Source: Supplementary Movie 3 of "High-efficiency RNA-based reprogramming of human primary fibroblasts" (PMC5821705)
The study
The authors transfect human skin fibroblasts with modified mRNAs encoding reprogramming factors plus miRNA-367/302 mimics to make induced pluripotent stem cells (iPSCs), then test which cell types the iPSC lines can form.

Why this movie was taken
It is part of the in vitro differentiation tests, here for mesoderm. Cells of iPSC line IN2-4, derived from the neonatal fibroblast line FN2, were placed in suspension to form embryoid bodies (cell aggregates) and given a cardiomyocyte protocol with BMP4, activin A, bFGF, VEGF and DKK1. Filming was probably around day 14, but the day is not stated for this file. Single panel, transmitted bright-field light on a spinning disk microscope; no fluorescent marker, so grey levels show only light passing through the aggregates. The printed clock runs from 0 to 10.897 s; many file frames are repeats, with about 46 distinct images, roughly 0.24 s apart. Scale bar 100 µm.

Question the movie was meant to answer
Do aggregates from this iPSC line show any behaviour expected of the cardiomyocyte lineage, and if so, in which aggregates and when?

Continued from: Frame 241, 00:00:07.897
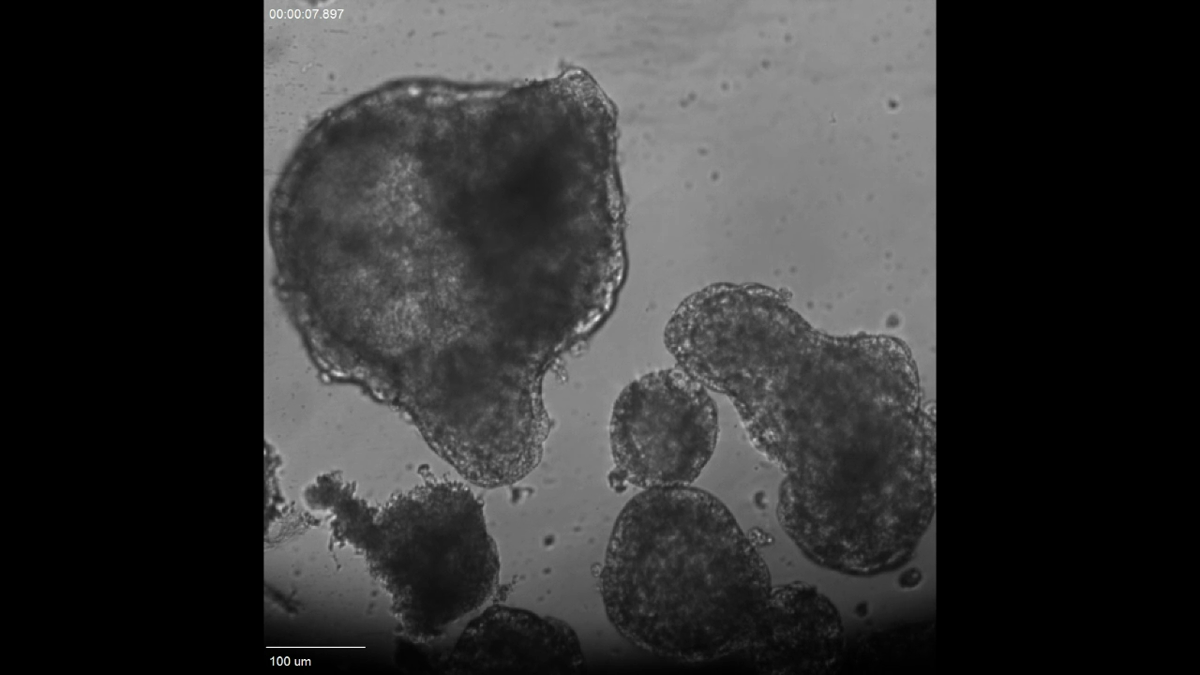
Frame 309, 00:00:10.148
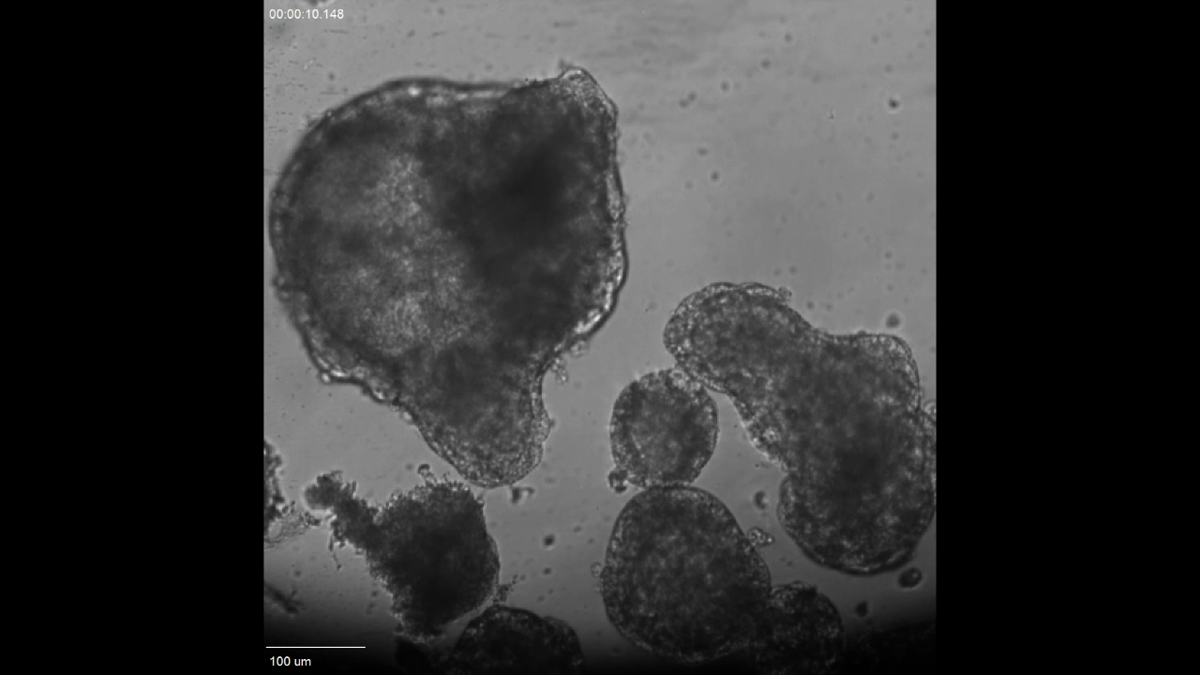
Both beating embryoid bodies run through two more cycles, and because their rates differ they now overlap in time. In the largest, the rim and shoulder beside the dense mass are back by 8.15 s, out at 8.90 s, recoil by about 9.40 s, are already half out again at 9.90 s and reach about 2 µm at 10.15 s. Nine excursions since 1.15 s average about 1.1 s apart, or 54 per minute, so its probable cardiomyocytes are still paced and mechanically coupled.

The lobed aggregate starts out at 8.65 s, peaks near 8.90 s together with the largest body, and is back by 9.15 s. It is out again at 9.90 s and still partly out at 10.15 s. Its nine excursions since 0.40 s average about 1.2 s apart, or 50 per minute. Its lag behind a given beat of the largest body has grown from about a third of a cycle to nearly a whole cycle, so the coincidence at 8.90 s is two clocks passing each other rather than coupling.

Probably the same pacemaker cells fire each time within each body, and gap junctions recruit the same muscle; the repeated recoil shows mechanical relaxation only. The ragged aggregate stays still, and the spheres show no beat of their own. Rhythmic movement is thus a functional sign of cardiac fate in two aggregates; stained sarcomeres or calcium recordings would be needed to confirm cardiomyocyte identity.

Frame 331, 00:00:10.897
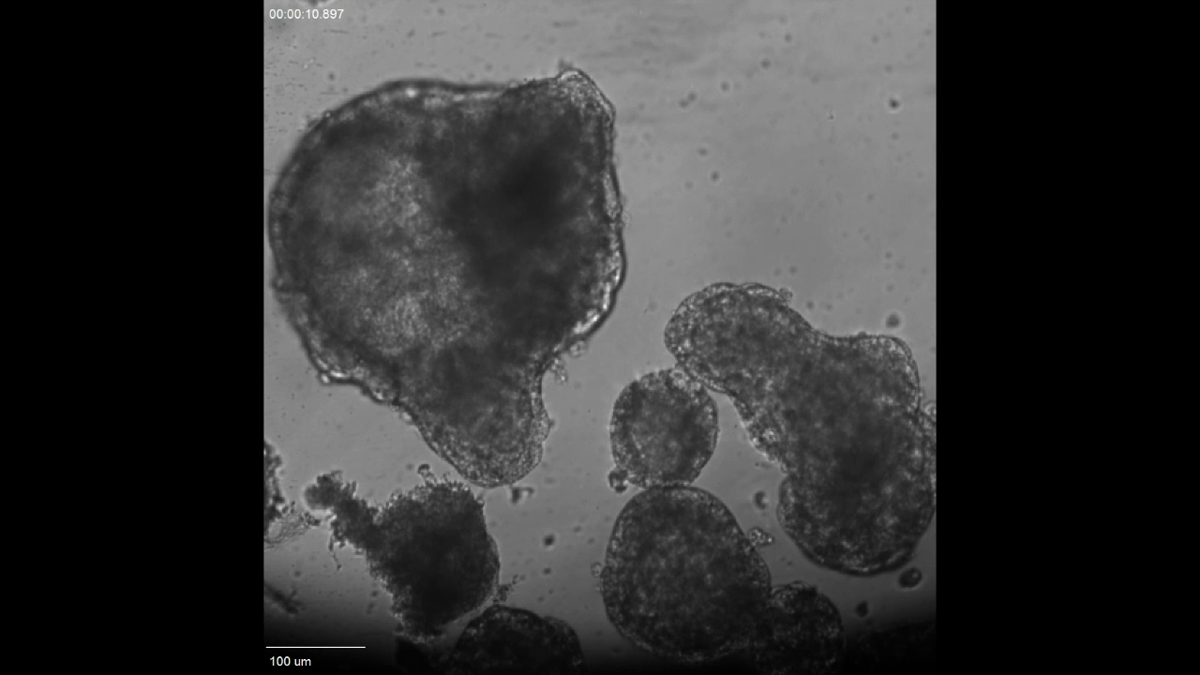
Both beating embryoid bodies relax and end the movie in their rest phase, so their probable cardiomyocytes are between spontaneous firings. In the largest, the rim and shoulder beside the dense mass move back about 2 µm, mostly by 10.40 s, then creep inward a few tenths of a micrometre to 10.90 s. In the lobed aggregate, the shoulder and arm tip draw back by about 0.7 and 0.4 µm by 10.40 s, the end of its ninth beat, and then stay put. At about 1.1 and 1.2 s per cycle the next beats would both fall due near 11.2 s, so this stillness is a normal pause, not a stop. Probably myosin has released actin and stretched tissue has pulled each surface back, while pacemaker cells drift toward threshold; neither is measured.

The ragged aggregate stays still, and the spheres show no beat of their own.

The movie therefore supports contractile, cardiac-like tissue in two aggregates with independent rhythms, both present from its first second. It does not show how many cells are muscle, or whether the quiet aggregates lack it.

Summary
Embryoid bodies guided toward heart muscle can form cardiomyocytes. Known from other work: such cells fire spontaneously, calcium drives actin-myosin shortening, and gap junctions spread the beat; none of this is measured here. Two embryoid bodies move rhythmically throughout. The largest is already in its outward, probably contracted state at 0 s and recoils by 0.40 s. Its rim and shoulder beside the dense mass then move about 2.5 µm outward nine times, from 1.15 to 10.15 s, and return each time. Its cycle is about 1.11 s, or 54 per minute. The lobed aggregate also beats nine times, at about 0.40, 1.6, 2.75, 3.9, 5.15, 6.4, 7.65, 8.85 and 10.0 s. Its shoulder and arm push out 1 to 2 µm while its notch flank draws in. Its cycle is about 1.21 s, or 50 per minute. Its lag behind the largest body grows from about 0.35 s to nearly a full cycle, so the two rhythms are independent. Overlaying the cycles of the largest body shows a fast rise of about 0.15 s, an active phase of about 0.3 s at half height, and a slower return. The small sphere touching the lobed body is pushed by a few tenths of a micrometre in step with it, and the larger sphere moves even less; neither shows a beat of its own. The ragged aggregate stays still.

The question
Yes for behaviour, no for identity. The largest embryoid body and the lobed aggregate both show regular, unstimulated movement from the first second to the last, as expected of cardiomyocytes. The outward shapes of the largest body at 0, 3.40 and 8.90 s against the inward shapes at 0.65 and 10.90 s show it, as do the lobed aggregate's displaced shapes at 0.40, 3.90 and 5.15 s against its rest shapes at 0.90 and 10.90 s. Still neighbours argue against stage drift, and two different steady rhythms in one field make a shared current or passive rocking unlikely. The movie does not prove cardiac identity, since no marker, voltage or calcium is recorded. It does not show when in differentiation beating began, because the day is not stated and only 11 s were filmed. Stillness in the other aggregates cannot exclude weak or rarely firing muscle.

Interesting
1. The two beating bodies keep different rates and slide past each other, coinciding near 8.9 s without locking. Each probably has its own pacemaker cells and no electrical link to the other. High confidence in the independence over 11 s; the pacemaker cells are inferred. Calcium imaging of both bodies, before and after they are brought into contact, would show whether they can couple.

2. In the largest body the rim beside the dense mass bulges outward in the brief phase, while the opposite wall around the light-transmitting region moves inward by about 1 to 1.5 µm and the projecting lobe stays almost still. The muscle may therefore lie away from the bulging rim, or the body may sway about a fixed lobe. The movement is well measured; the location of the muscle is a guess. Faster displacement mapping with calcium imaging, then troponin T staining of the same aggregate, would locate the active cells.

3. The two beating bodies are the two largest that lie well within the field. Size or internal architecture may affect cardiac differentiation, but two aggregates could be chance. Scoring beating and cardiac markers in many size-sorted aggregates would test it.

4. After its beats the largest body creeps a few tenths of a micrometre further toward rest, perhaps from slow calcium clearance or viscous passive tissue. Moderate confidence that the tail is real, since it recurs; its cause is unknown. Imaging at 50 frames per second or more with a calcium dye would separate the two.

